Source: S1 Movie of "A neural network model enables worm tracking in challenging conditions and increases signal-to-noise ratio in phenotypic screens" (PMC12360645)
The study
The authors train a neural network, DeepTangleCrawl (DTC), to find the posture of C. elegans crawling on agar with bacterial food. It is adapted from a model made for swimming worms and takes short clips of 11 frames as input, not single images. They compare it with other tracking programs.

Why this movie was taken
It is a test of DTC in a difficult scene, with many worms that can touch or overlap and eggs in the background. The view is a single brightfield panel: grey background, worms as dark slender bodies, eggs as small dark objects. The red lines are not a fluorescent marker; they are the skeletons (body midlines) predicted by DTC and drawn over the video. Strain, age and any treatment are not stated for this movie. The paper's training and evaluation recordings were made at 25 frames per second and 12.4 µm per pixel; whether this file keeps that speed and scale is not stated. About half of its frames are duplicates. No clock or scale bar is visible.

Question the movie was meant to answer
How completely and accurately do the red skeletons follow each worm over time, both when worms are alone and when they are in contact, and are background objects marked as worms?

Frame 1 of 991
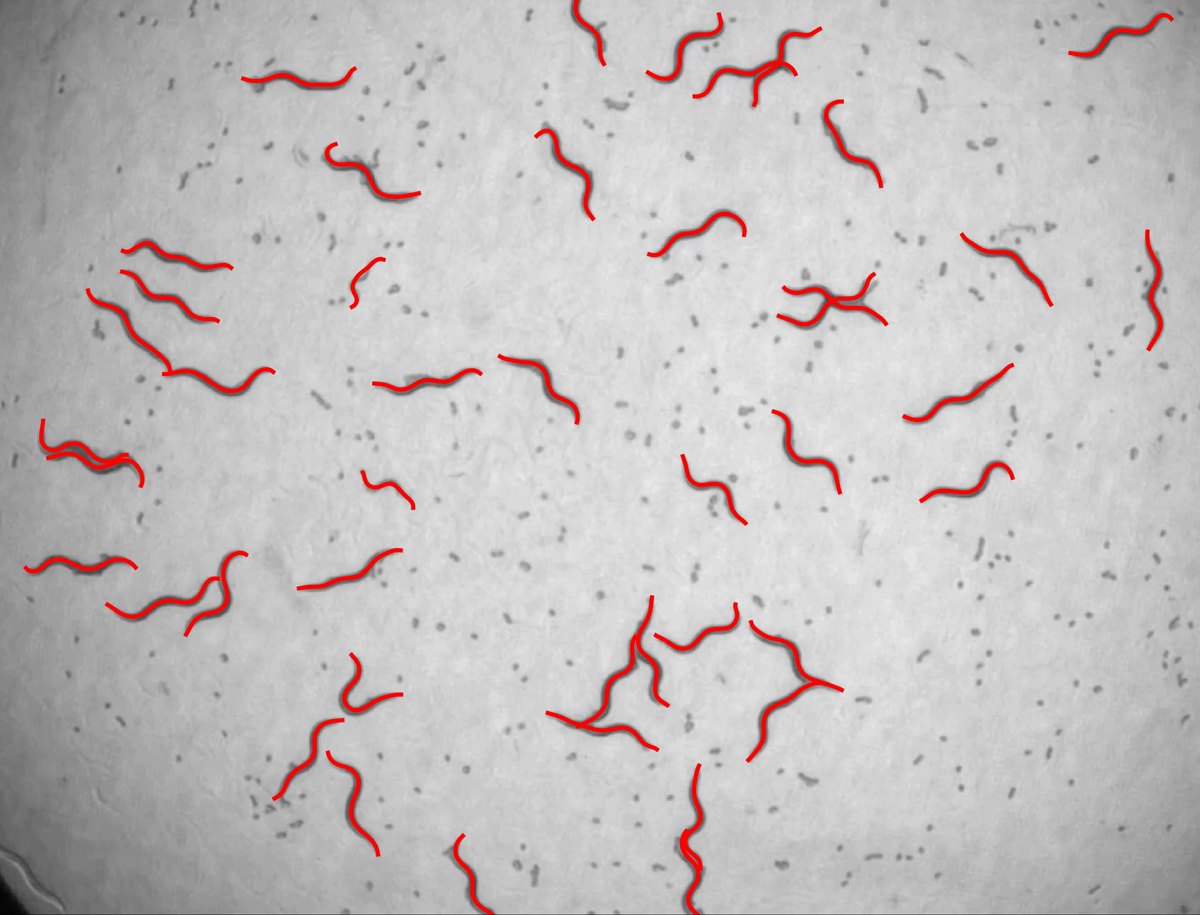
A crowd of roughly 40 C. elegans is spread over agar, and most hold the S-shaped posture of crawling. In this animal, motor neurons contract the dorsal and ventral body-wall muscles in antiphase, and the bends travel along the body. A worm on agar lies on its side, so these bends fall in the plane of view and the midline captures most of its posture. The thin water film presses the worm to the surface, and sideways grip turns the travelling wave into thrust. Isolated worms show about one to one and a half waves, as expected for crawling, though a still frame cannot give direction or speed.

The many small dark objects are eggs, so egg-laying adults have probably been here; two noticeably shorter worms may be younger animals.

The test is whether DTC keeps one midline per body when worms touch. Lone worms are traced nearly end to end, and no egg is visibly marked. Several worms already cross, lie side by side or meet at their ends, and most receive separate midlines. In one crossing pair, a paler, blunt strip lies uncovered beside a predicted end, so either that fit is imperfect or something that is not a crawling worm lies there. Which ends belong together at crossings will need movement to settle.

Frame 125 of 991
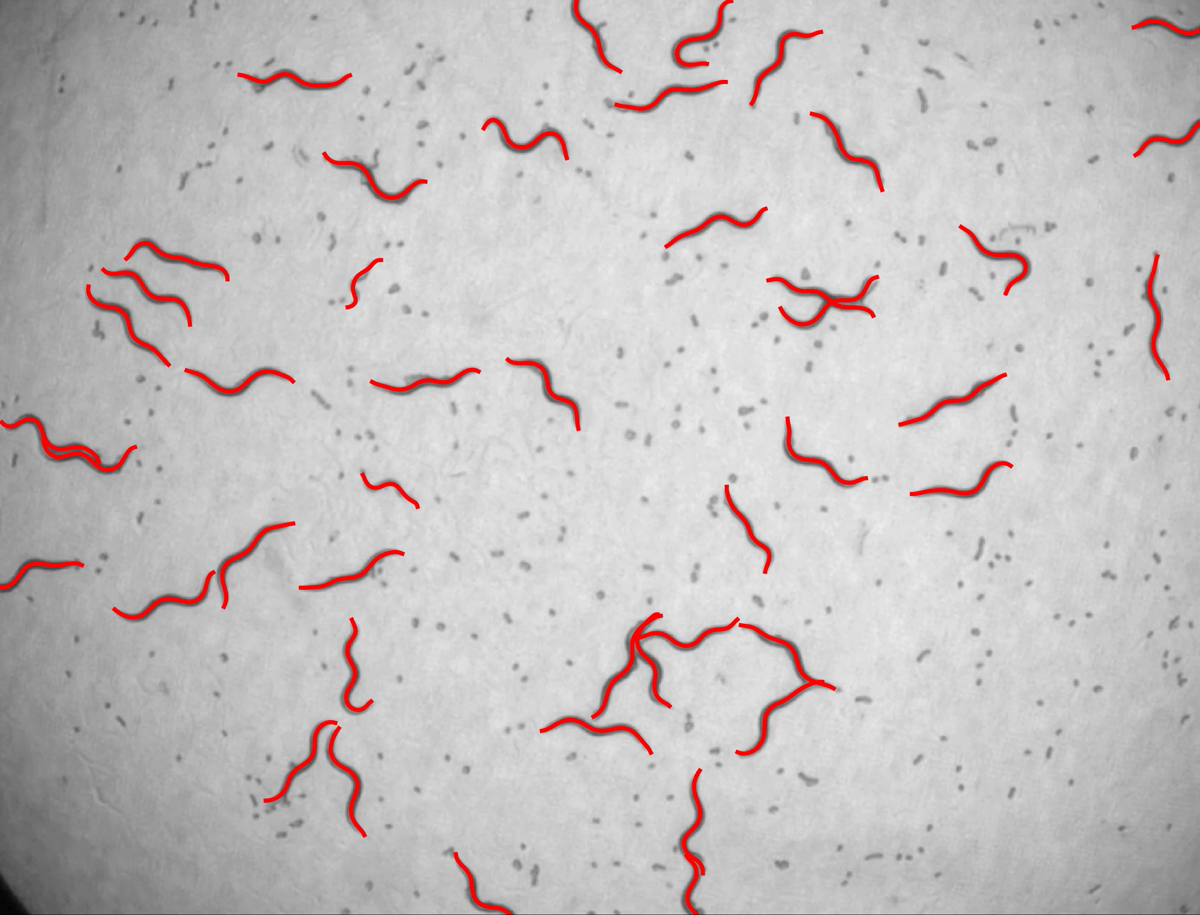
The worms divide sharply in how much they travel. A minority pass waves along the body and advance up to about half a body length, while many shift little or only swing their ends. Slow dwelling and faster roaming are well known on bacterial food, and could explain this mix, but the interval is short and strain and age are unknown.

In the lower left, one mover drags its trailing end around the bend its body already occupied. Each segment follows the one ahead, so sideways grip on the agar turns the wave into thrust with little slip. Near the right side, another worm keeps one end in place and curls the other into a hook, probably a head turn.

Movement resolves the upper crossing: one worm slides off a nearly stationary neighbour, and both midlines emerge continuous. The central-right pair stays crossed, but one partner creeps through it: its upper-left end extends as its lower-right end draws in. The uncovered strip beside the right-hand ends stays put. At the lower-left corner, a faint curved worm crawls out of view; DTC picks it up soon after the start and follows it until little more than its trailing end is left. No egg is visibly traced.

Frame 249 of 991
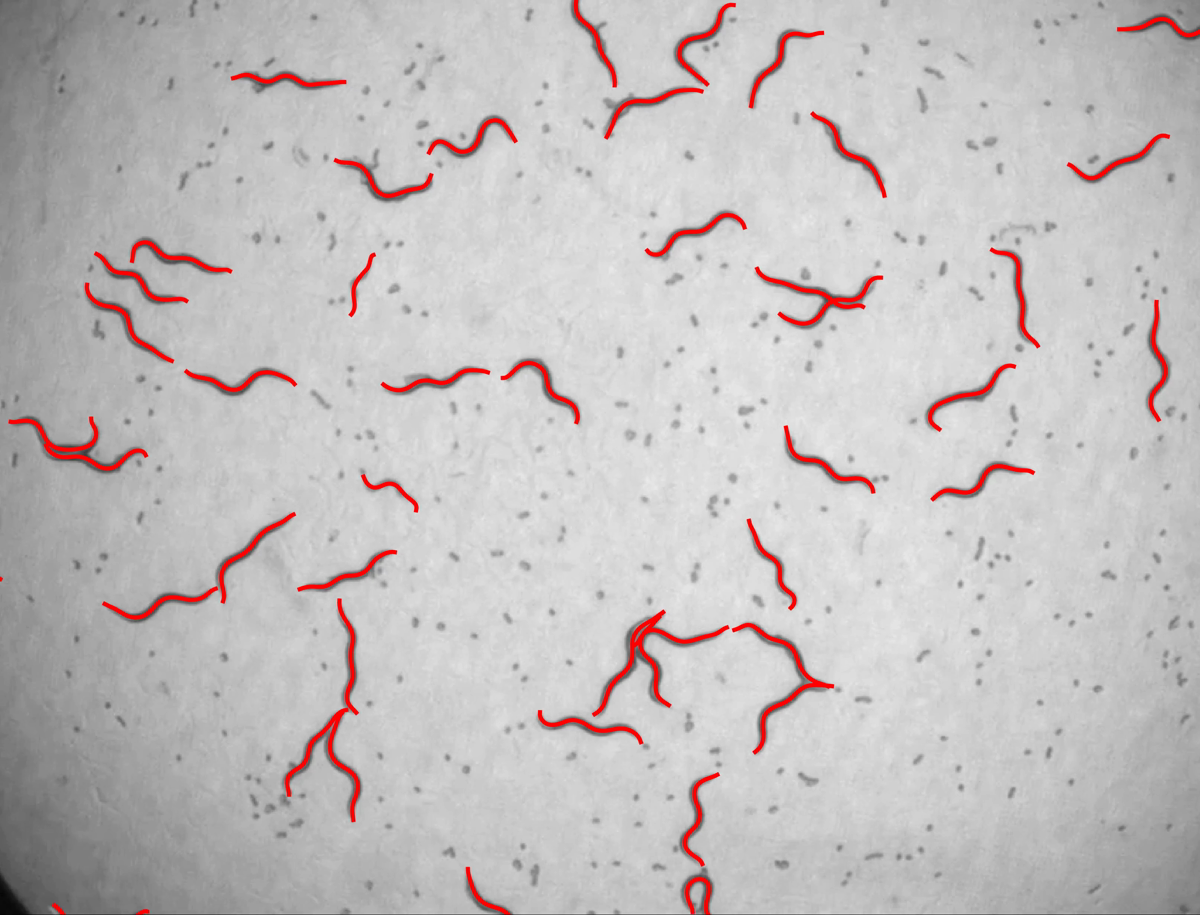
The same mix of roamers and near-stationary worms persists, and the movers keep direction across several bends, as sustained crawling requires. Near the right side, the worm that hooked one end now straightens and advances with that end leading, which strengthens the head-turn reading. Another worm enters from the right edge, and one leaves almost completely at the left. At the bottom edge, a worm bends into a tight loop; this resembles the omega turn C. elegans uses to reorient, but its body is cut off, so that is a guess.

Contacts form and end as worms move. At the top, two worms meet and then separate with both midlines intact; at lower left, a straightening worm touches a pair and all three keep their own lines. In the left side-by-side pair, one worm curls an end away, yet two midlines remain. In the central-right pair, one partner keeps creeping: its upper-left end extends by about a tenth of a body length while its lower-right end draws in by the same amount, so those two ends probably belong to one worm. The pale strip beside the right-hand ends stays uncovered and does not move. No egg is visibly traced.

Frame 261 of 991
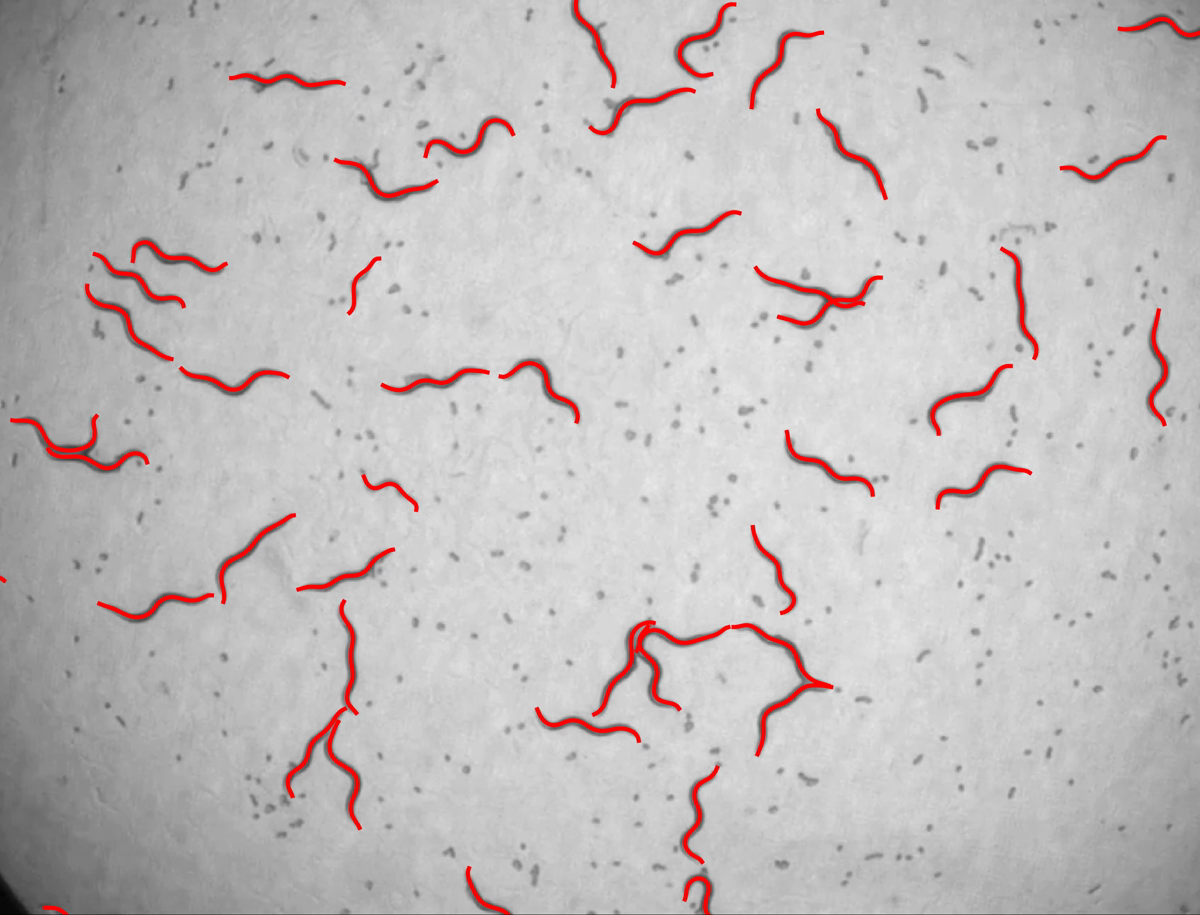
This short interval isolates the start of the forward bend: in several movers the leading end swings first, while the rest of the body slides along its existing curve. The worm just above and left of the crossed pair straightens its hooked leading end and advances with it. To the right, the lower of two neighbouring worms curls its leading end downward as the opposite end creeps after it. In C. elegans, B-type motor neurons sense bending of the segment ahead and contract their own muscles to match, which probably carries these bends backward here.

At the top, the mover and its hooked neighbour draw further apart. In the lower-left trio, one worm backs or crawls out of the junction. Both keep clean midlines.

In the lower-central cluster, a straight spike on one midline folds into a hook along the dark body, more likely a corrected fit than a movement. The crossed pair still has an uncovered pale strip beside its right-hand ends.

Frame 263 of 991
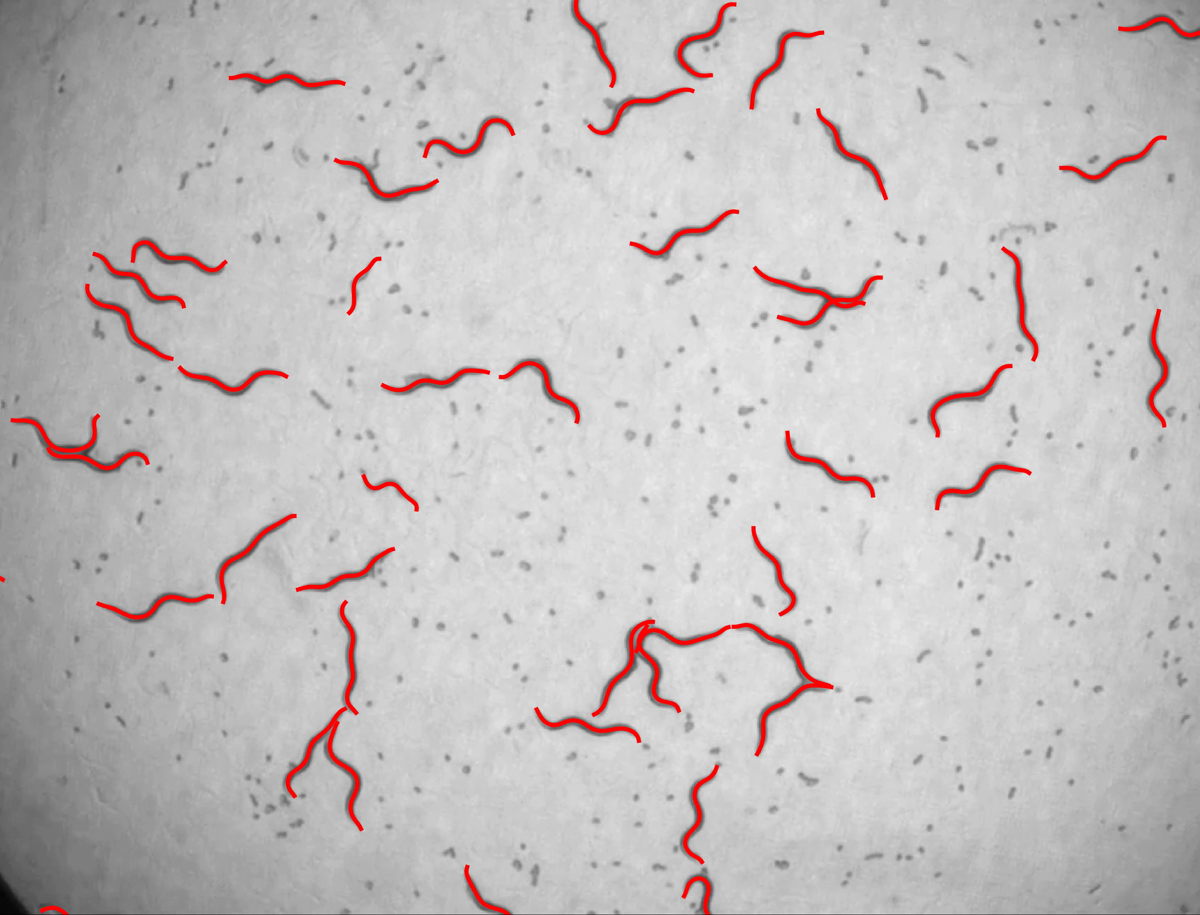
The worms scarcely change posture in this interval, which is probably a small fraction of one body wave, so no turn, reversal or new contact can be read from it. In a few worms, including the lone one above centre and the lower of the pair at the top, both ends shift slightly the same way while the bends keep their shape. That fits a body sliding along its own track with little sideways slip, although the shift is only about two percent of body length.

Most other worms, including the side-by-side pair at the left, hold still. Resting muscle tone and the grip of the agar could both preserve their curves without a travelling wave.

The lower-left trio still lies close together at its junction, with three separate midlines. The crossed pair keeps the same uncovered strip beside its right-hand ends, so this is not a flicker of the fit. No egg is visibly traced.

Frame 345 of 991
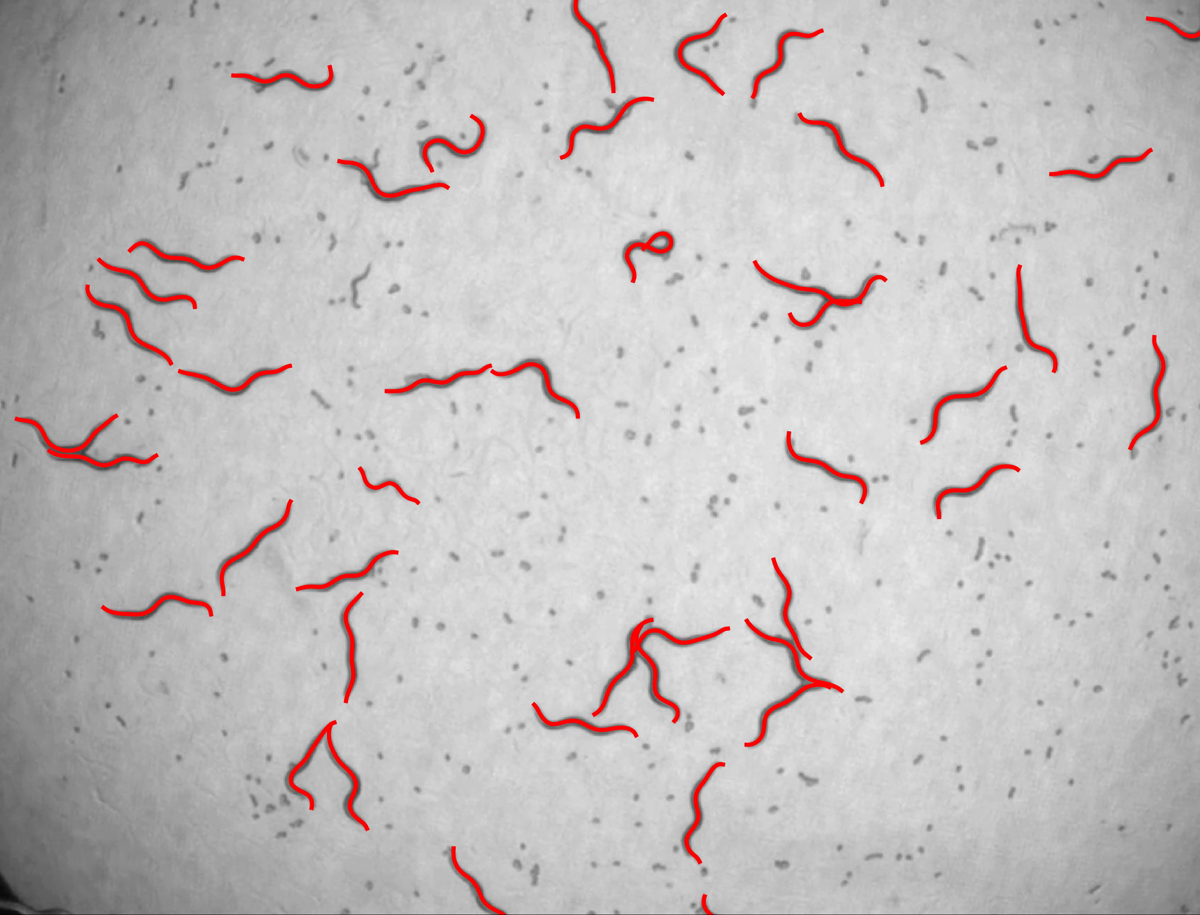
The worm above centre makes a sharp turn, probably a reversal followed by an omega turn. It first slides with its left end leading, then that motion fades as the opposite end folds back until it meets the body and closes a loop. In C. elegans, command interneurons drive the reversal, and a deep ventral contraction near the head then reorients the animal. That would make the curling end the head, although neither head nor ventral side can be identified here. One midline survives the self-contact, with its end placed plausibly inside the loop.

In the lower right, a worm crawls onto its neighbour and crosses it, and both keep their midlines. The upper worm of the lower-left trio crawls clear. The looped worm at the bottom edge slides almost out of view, so the omega guess there stays untested.

The short worm left of centre loses its midline by the end although its body remains visible: a missed detection, not a departure.

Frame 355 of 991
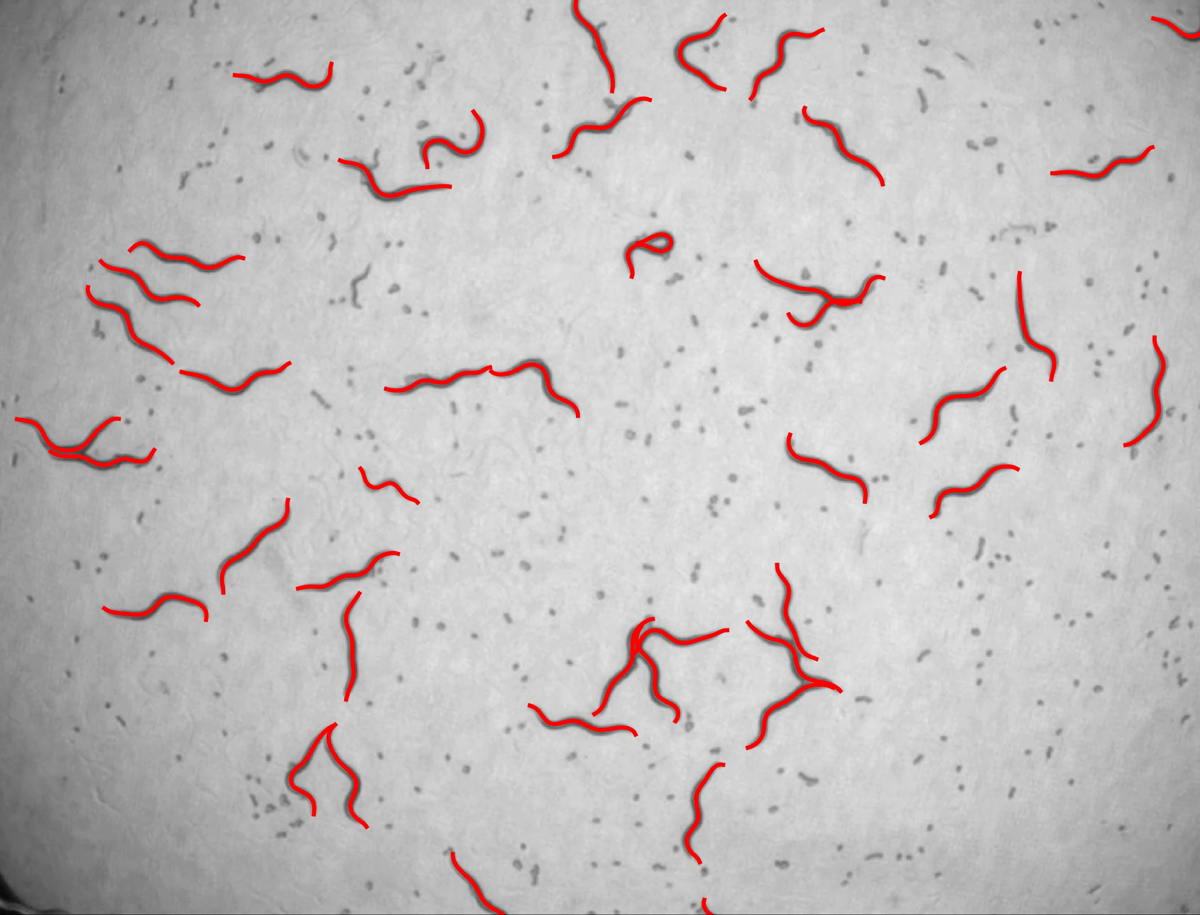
The worm above centre carries its turn further: the curled end, after closing the loop, slides back along the worm's own flank as the loop narrows into a teardrop. The opposite end draws slightly toward the loop, so the body seems to be starting to advance behind the curled end. This supports that end being the head in an omega turn, although escape in a new direction is not yet visible. Sustained contraction on the inner side probably holds the bend. The single midline follows the self-contact plausibly.

Near the right side, a worm slides lower-end first by nearly a tenth of its length with its curve preserved, while the lower of the neighbouring pair mainly swings its tip, a likely head sweep without net travel. In the lower right, the crossing worm creeps further over its neighbour, and both midlines persist. The central-right pair remains crossed, with the strip beside its right-hand ends still uncovered, and the short body left of centre is still untraced.

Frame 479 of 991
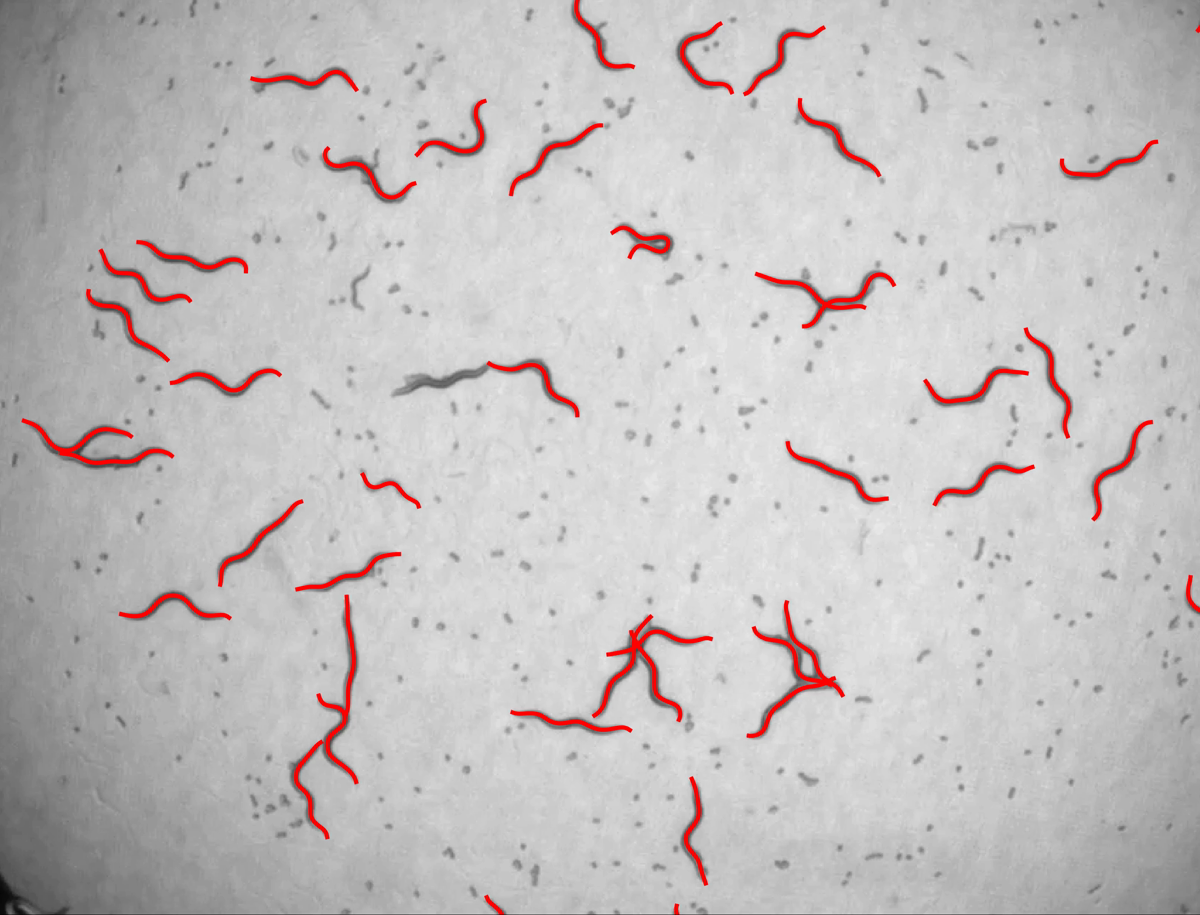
The turning worm above centre is completing what looks like its omega turn: the curled end slides along its own flank and emerges on the far side, while the opposite end is drawn toward the bend. The loop opens into a hairpin, bringing the presumed head through nearly half a circle. Most of this happens early, and escape then slows.

At the right, two worms crawl more than a third of a body length with the trailing half following the leading bends. Between them and the crossed pair, others swing one end repeatedly with little travel, probably head-muscle activity without a sustained body wave.

In the lower right, a worm bends its leading end and pushes into the crossing, so three bodies now meet. In the lower left, one worm crawls up across its neighbour's tip; all keep separate midlines. One crossed worm slides slowly through its partner.

The left worm of the central end-to-end pair abruptly loses its midline although its dark body stays, another missed detection. Its outer end looks broad, so a second overlapping body is possible.

